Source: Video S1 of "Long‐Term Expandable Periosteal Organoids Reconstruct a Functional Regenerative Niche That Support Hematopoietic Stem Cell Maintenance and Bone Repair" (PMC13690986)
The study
The authors take periosteum, the thin membrane covering bone, from the femurs and tibias of 6-week-old Sprague-Dawley rats, digest it to single cells, remove Desmin+ muscle cells by sorting, and grow the rest in 3D in drops (domes) of Matrigel to make organoids. They then test the cultures in vitro and after transplantation.

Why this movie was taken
It is part of the basic description of the culture. Cells in 40 µL Matrigel drops are kept in a mesenchymal expansion medium with growth factors; a ROCK inhibitor is added for the first 2-3 days. Single panel, greyscale transmitted light, no fluorescent marker; probably from the Incucyte live imager named in the paper. The printed clock runs from 0d 0h 0m to 6d 7h 33m over 78 frames, so about 2 h apart. Scale bar 800 µm; field 2.44 x 1.98 mm. Not stated: the passage number, and how this movie differs from Video S2, cited at the same place.

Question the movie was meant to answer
How do the shape, number and arrangement of the cells in the gel change, if at all, over about six days?

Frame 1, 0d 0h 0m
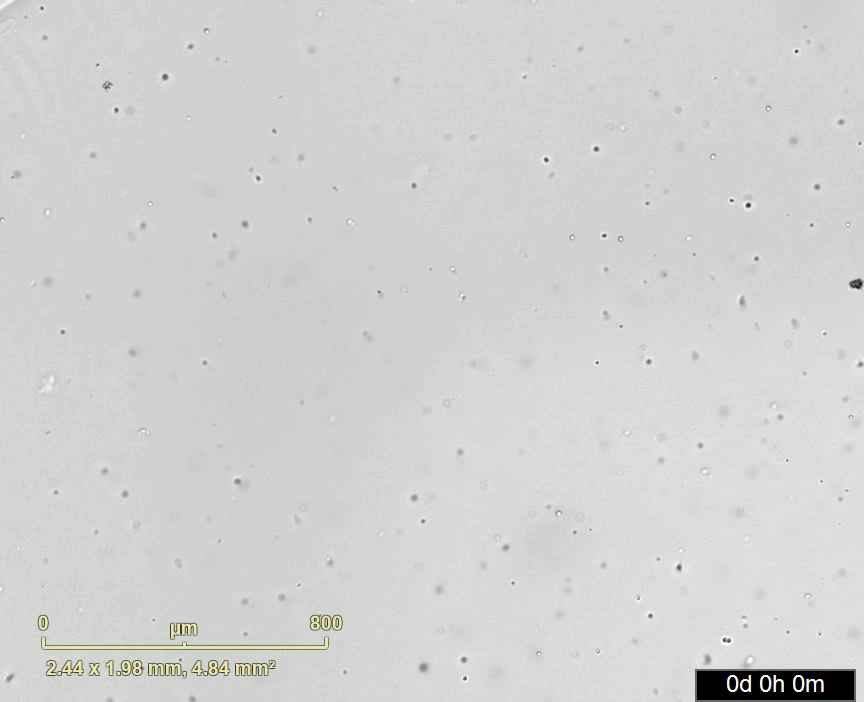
Periosteal cells, freshly freed from the membrane that covers rat long bones, sit scattered through a Matrigel dome as isolated round bodies, most roughly 10-20 µm across. Many lie above or below the focal plane and look like soft discs, so the population is spread in three dimensions. In vivo, the periosteum holds an outer layer of fibroblasts and an inner layer rich in skeletal stem and progenitor cells, which proliferate and make bone or cartilage during growth and repair. Enzymatic digestion has stripped these cells of their native matrix and neighbours, and sorting has removed Desmin+ muscle cells. Matrigel offers laminin and collagen IV for integrins to grip, the expansion medium supplies mitogens, and the ROCK inhibitor dampens the actomyosin contraction that can kill dissociated cells.

The cells have not visibly spread: none shows a clear process, and neighbours are mostly tens to hundreds of micrometres apart. A touching pair and a few dark clumps are exceptions, probably incomplete dissociation or aggregates, though a recent division could also give a pair. Some of the smallest specks may be debris or dead cells, since transmitted light does not report viability. The experiment now asks whether these cells survive, extend, migrate and divide, and whether any multicellular structures arise by clonal growth or by cells joining up.

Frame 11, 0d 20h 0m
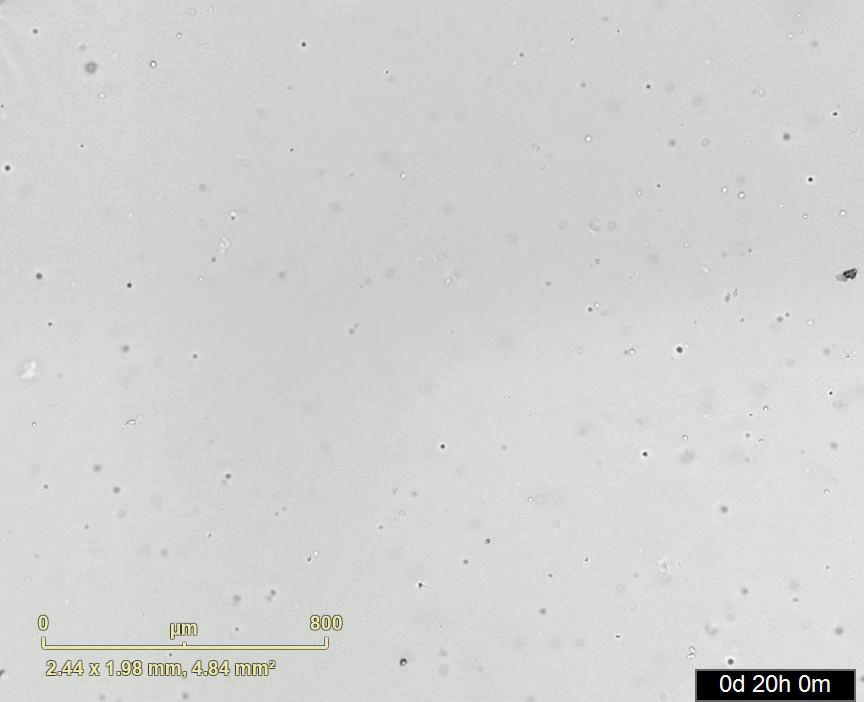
A minority of periosteal cells have begun to leave the rounded state and grip the gel. Near the right edge, a round cell has put out several short, thin processes by about 12-14 h. On the left side of the field, a two-lobed body starts to extend at about 10 h and by 16-20 h is an irregular, branched form roughly 60 µm long. A few others have become elongated or carry a single fine tail. Such protrusions probably combine actin-driven extension with integrin adhesion to laminin, and ROCK inhibition, if still present, would favour them by lowering cortical tension.

Most cells remain round and isolated, so the response is slow and uneven, perhaps reflecting differences in cell type, digestion damage or local gel contact. An elongated body on the right seems to be in two pieces at 20 h, and the dark clump seems to have a pale extension, but bodies across that area are doubled by the same offset in this one image, so neither is evidence of division or of emerging cells. Focus shifts between frames, so fewer sharp bodies cannot be read as cell death, and net proliferation is not evident.

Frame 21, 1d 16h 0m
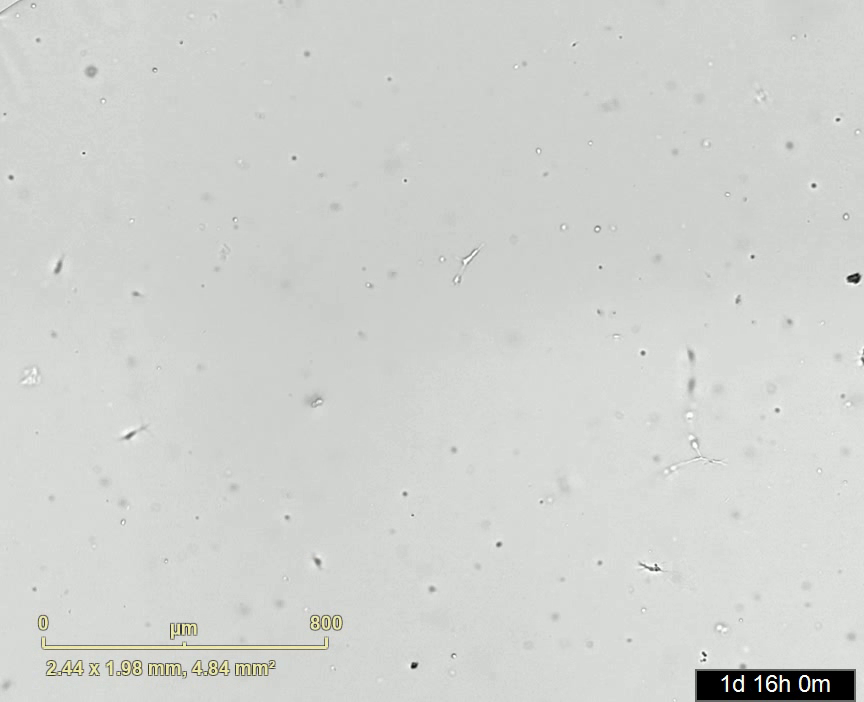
More periosteal cells are now switching from a round to a spindle or branched, fibroblast-like shape, and the change has sped up since about 1d 6h. On the left, a cell that had stayed round sends out a process at 1d 12h and is a tapered spindle by 1d 16h. The branched form nearby has grown into a stout body with fine tips, about 90 µm long. Such polarity probably reflects protrusions pulling on integrin contacts, with ROCK inhibitor perhaps still present. Laminin-rich gel may also be remodelled by proteases, but this is not visible.

On the right, thin elongated cells seen at 1d 10h-1d 12h are followed by a broken line of several bodies and slender processes spanning roughly 300 µm. This is the first hint of multicellular alignment. Division, migration along one another, or both could produce it, and touching is unproven because some bodies lie out of focus. Most cells remain round and isolated, so only a subset is responding.

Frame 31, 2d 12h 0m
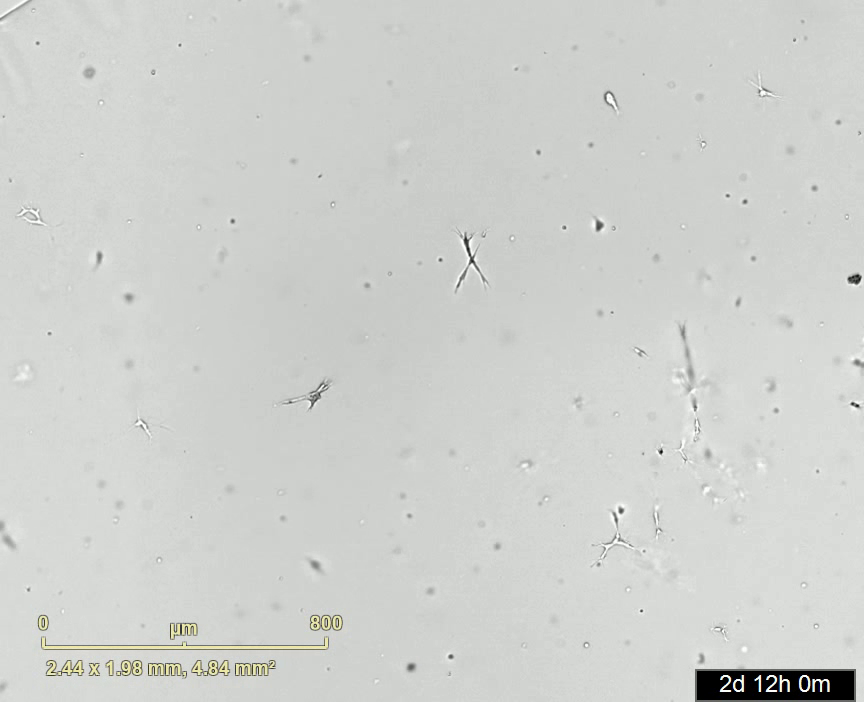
The responding periosteal cells have moved from simply spreading to migrating and forming small multicellular groups. Near the left edge, one spindle has become two joined bodies by 1d 18h; they separate from about 2d 2h and lie over 200 µm apart by 2d 12h, by which time the one left behind has itself become at least two cells. Division followed by daughter migration is the likeliest reading, but mitotic rounding is not seen and overlapping cells could also part. The nearby spindle cell stays almost in place while redrawing its processes, becoming three-armed at 2d 6h and shorter by 2d 12h. These arms are therefore transient, probably actin-driven probes that persist only where integrins hold.

A body left of centre stays compact for longer. It puts out a few short processes by 2d 0h, withdraws them and rounds up at 2d 4h, then from 2d 6h sprouts into a branched form over 150 µm across. Rounding just before spreading would fit a mitosis, but simple retraction would look the same. The central cells now form an X, and the group on the right has gained elongated and branched members. Division and recruitment may both contribute; tracking gaps prevent separating them. Most small round bodies remain inert, so growth is concentrated around a few founders.

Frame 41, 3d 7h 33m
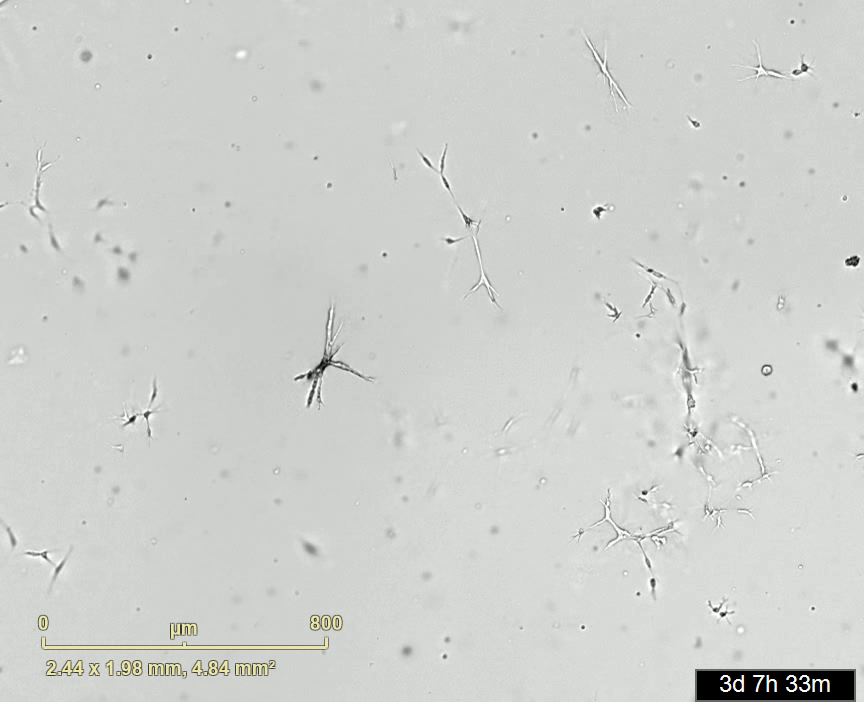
The responding periosteal cells are now multiplying, and their descendants stay loosely linked as branched colonies. The clearest case is the isolated three-armed cell on the left: it is two bodies by 2d 14h-2d 16h, three by 2d 18h-2d 22h and about six by 3d 7h, one of which has crawled clear, with no neighbour seen arriving. Division is the likeliest source, although the pace suggests that the "single" cell may already have been two overlapping ones. Near the left edge, the descendants of the earlier spindle show the same trend, from about four bodies at 2d 16h to seven or more by 2d 22h, now scattered as a loose colony.

The compact group left of centre pulls in its arms at 2d 16h-2d 18h, then re-extends into a star about 300 µm across. Retraction before mitosis could explain this. A general contractile response to ROCK inhibitor withdrawal, due around now, fits less well because other groups stay extended.

The central X opens into a chain of bodies roughly 500 µm long, probably as cells divide and crawl outward while keeping contact. Groups on the right also branch further, whereas many scattered round bodies remain unchanged.

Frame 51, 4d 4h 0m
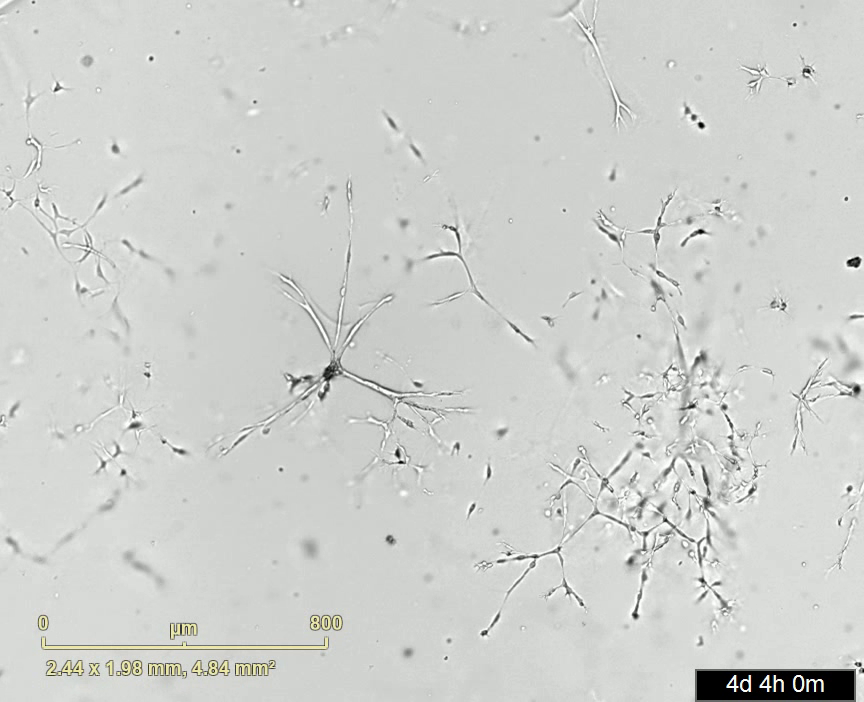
The periosteal colonies have entered a fast phase of outgrowth, and some are merging into a network. On the right, the branched lower group meets the vertical chain around 3d 14h-3d 18h. Spindle and branched cells then crowd their junction, forming a mesh over 1 mm long by 4d 4h. Division probably supplies most of the cells, with migration and drift into focus adding some; the overlapping bodies prevent a count.

The compact group left of centre grows from about 300 to 700 µm across while it keeps a dense core. Its arms become strings of spindle bodies that fork at the ends, suggesting that cells crawl outward along one another, pulling on integrin contacts. The upright arm shows this best: it lengthens from about 290 µm at 3d 18h to about 520 µm at 4d 2h, close to 30 µm an hour. A leading spindle cell runs ahead on a thin thread, and the thread thickens behind it, probably as other cells follow the same track.

Contacts are reversible: the central chain sheds two spindles from its upper end, qualifying my earlier remark that its cells keep contact. Many round bodies remain inert.

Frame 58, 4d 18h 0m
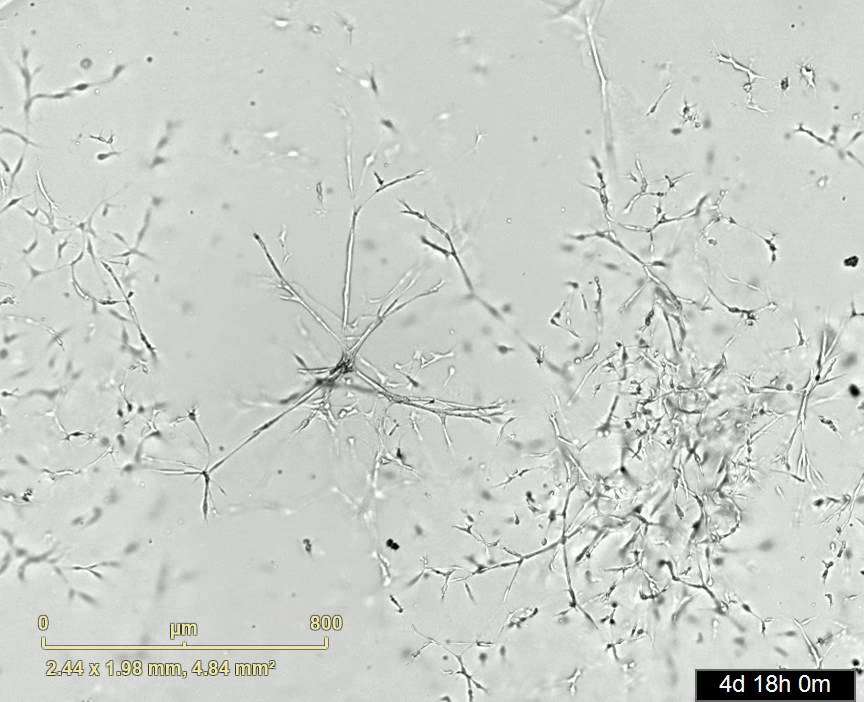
The separate periosteal colonies are now linking up while they keep expanding. On the left, the star's lower arm and an outlying spindle cell from the neighbouring colony close the gap between about 4d 7h and 4d 12h, and their meeting point becomes a branched node that persists. At the far right, a small star elongates and reaches toward the mesh. The chain entering from above nearly meets the mesh's upper end by 4d 16h-4d 18h. Projection could exaggerate these last two contacts.

The mesh fills in most, with spindle and branched cells packing its gaps and spreading outward. Division probably drives this, with migration and focal drift contributing. The star's upper-left arm lengthens by roughly 150 µm in 14 h, compatible with crawling. Tips may follow neighbours or matrix fibres aligned by traction, though neither guidance cue is visible. The upright arm, after its fast outgrowth, forks about 450 µm from the core, where cells turn aside toward the central chain. More spindle cells appear on the left, still loosely arranged.

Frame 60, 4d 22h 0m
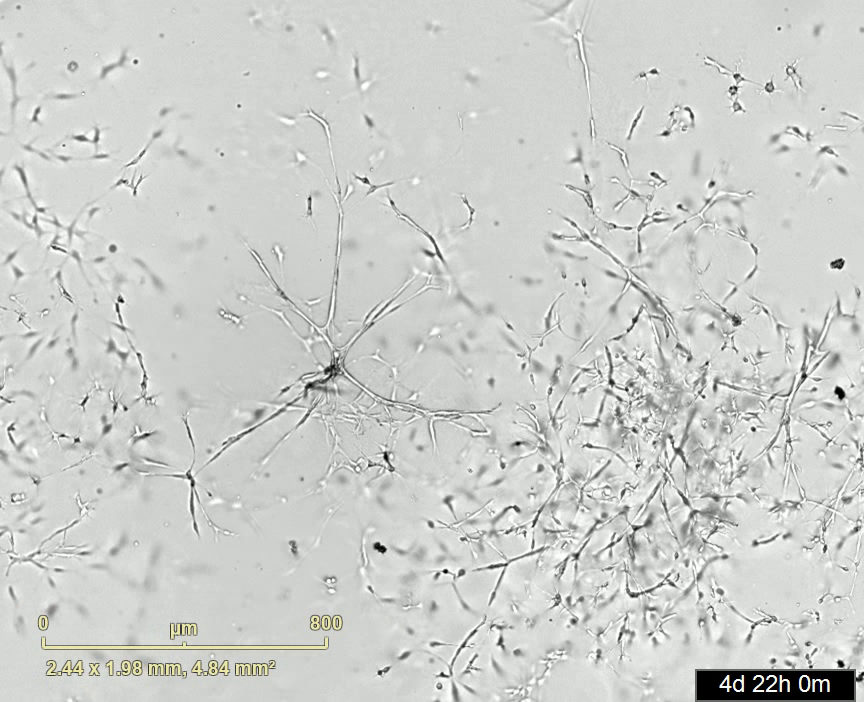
The colonies are now behaving differently: the dense mesh is still growing, the star holds its shape, and the left colony is dispersing. In the mesh, spindle cells crowd the lower half, and by 4d 22h several strands converge on common points there. Division plus cells crawling along one another, perhaps on gel aligned by traction, would explain this, although cells coming into focus add some. A side process of the far-right star lengthens slightly and now appears to reach the mesh.

Once the leftward drift of the whole field is allowed for, the star's main arms barely advance, so outgrowth is intermittent. The bridge to its left persists, and its node extends its lower branches, supporting stable adhesion there. On the left, a string of spindle cells separates from its colony and shifts outward by roughly 100 µm, compatible with migration. These contrasts may reflect different cell-cell adhesion or founder types, which transmitted light cannot identify.

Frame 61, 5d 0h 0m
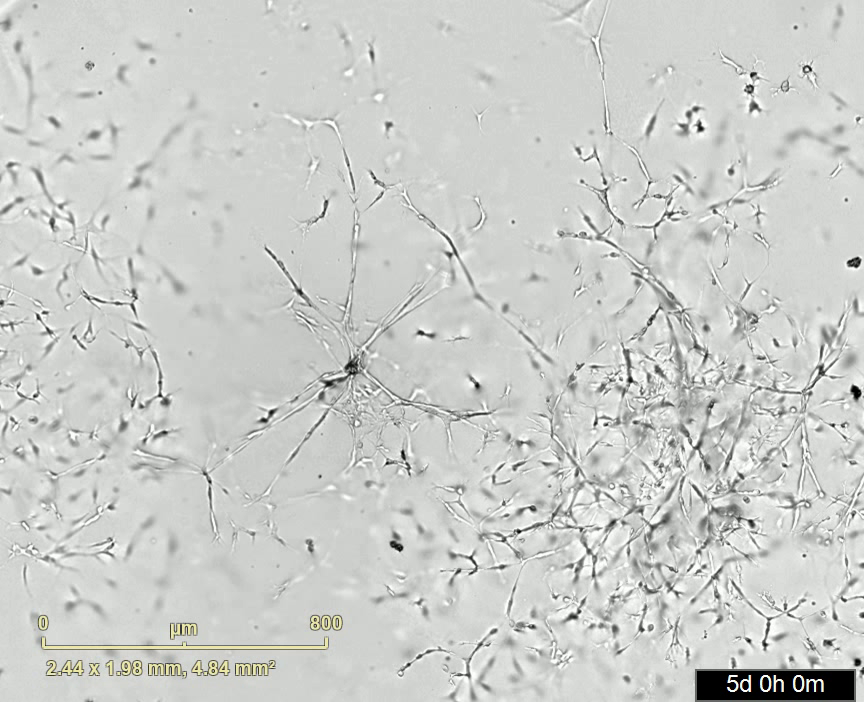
Over these two hours the periosteal colonies mostly consolidate rather than expand. Once the whole-field shift is allowed for, the star's upper-left arm and the string of spindle cells beside the left colony hold their positions, so both outgrowth and dispersal appear to come in bursts, perhaps as cells pause to renew adhesions or divide.

To the right of the star, a strand of spindle cells now reads as a nearly continuous chain over 600 µm long, ending close to the mesh. Blurred bodies already marked its lower course at 4d 22h, so refocusing explains most of this apparent growth, and contact with the mesh is unproven. The bridge left of the star persists, but its node no longer shows its upper process, either retracted or out of focus.

In the mesh, converging strands and the link to the far-right star remain, suggesting stable cell-cell or matrix attachment. Slightly more spindle cells fill the lower half, but the focus change prevents attributing them to division.

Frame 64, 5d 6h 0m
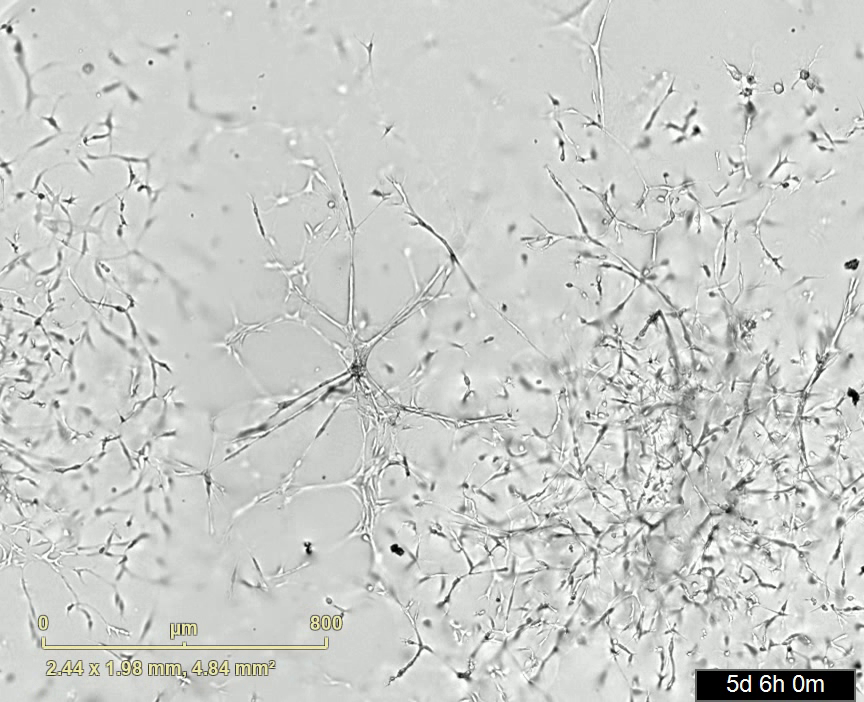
The periosteal colonies resume expanding, with the star and mesh growing toward each other. Beneath the star's core, a loose fan of thin cells becomes a bundled strand reaching about 480 µm down, with a side arm curving left. Cells probably crawl along one another and are drawn into line by traction. Refocusing contributes here, and probably explains most of a new left-hand branch.

At the upper-left arm, a leading spindle now lies ahead of a gap, suggesting that it detached and migrated on. The arm leading to the bridge node also ends short of it by 5d 4h, so my claim of a persistent bridge now looks doubtful, although a thin process out of focus could still connect them. The node's upper process is visible again.

In the mesh, spindle cells fill the sparse lower-right patch and spread toward the star. The left colony also looks denser. Division plus migration is likely, but focus changes prevent a count.

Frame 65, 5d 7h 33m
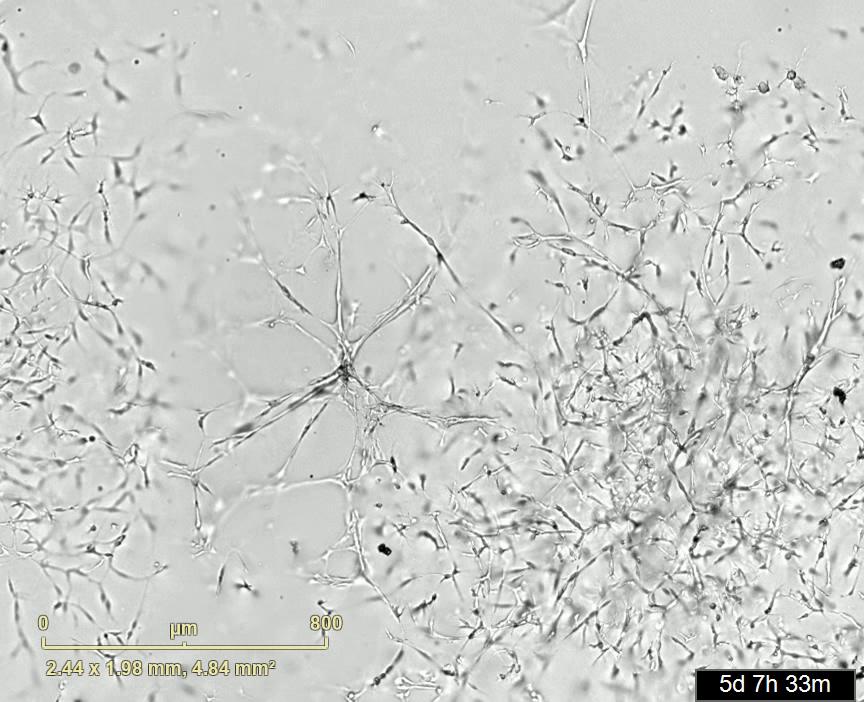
Over this hour and a half the periosteal network mostly holds its layout, and the main news is about which connections are real. Allowing for another leftward shift of the whole field and a changed focal plane, the star's core and main arms stay put. The bundled strand below it keeps its left-curving side arm, so these are probably lasting structures held by cell-cell and integrin contacts.

That strand now reads as a nearly continuous line of spindle cells almost 700 µm from the core, skirting the mesh. Bodies already dotted its lower course at 5d 6h, so refocusing explains most of the apparent growth.

The star's lower-left arm again appears to reach the bridge node, so my doubt about a persistent bridge was probably too strong; a thin link may have lain out of focus.

In the mesh, convergence points and the far-right link persist, while individual spindle cells rearrange between them. Continued division is likely but cannot be shown here.

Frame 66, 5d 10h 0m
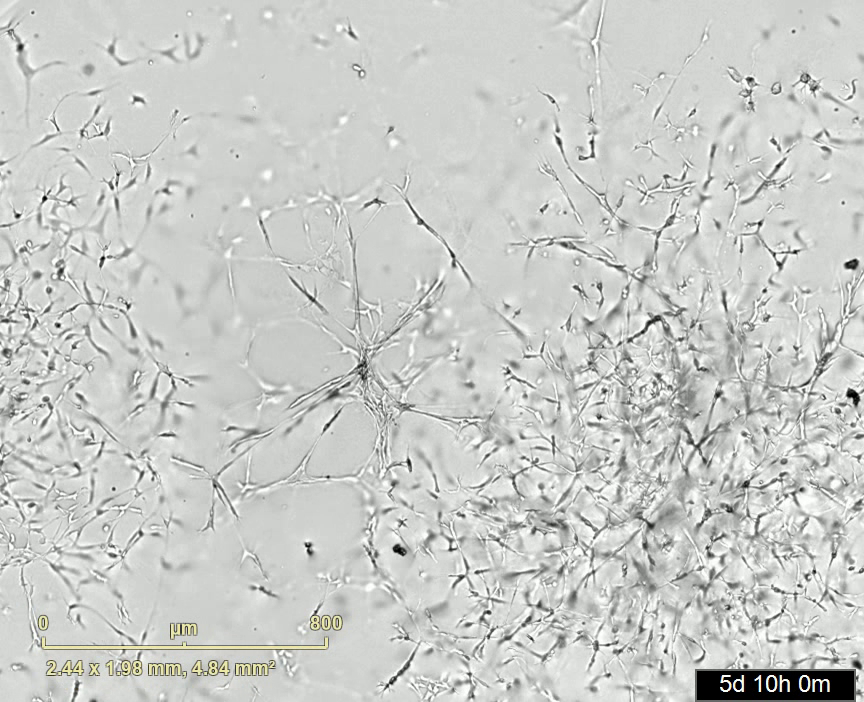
The periosteal network keeps its main framework while cells redraw the links between its anchored points. Once a rightward shift of about 45 µm and refocusing are allowed for, the star's core and main arms hold position. Above it, a row of cells now arches between the tips of its upper arms, although blurred bodies already lay there, so refocusing explains much of this link. The bridge node persists and its lower process now forks, suggesting renewed probing from a stable attachment.

In the mesh, the X-shaped crossing persists, but its long lower strand no longer reads as continuous; cells may have moved apart or left focus. The far-right link looks more crowded, and its leftward branch can be followed further, consistent with cells adding on by crawling or division.

The long strand below the star now breaks into separate, partly blurred bodies, so calling it nearly continuous was probably too strong. The left colony is denser even in the gel visible at both times, so it is filling, by division or by cells moving in from beyond the field.

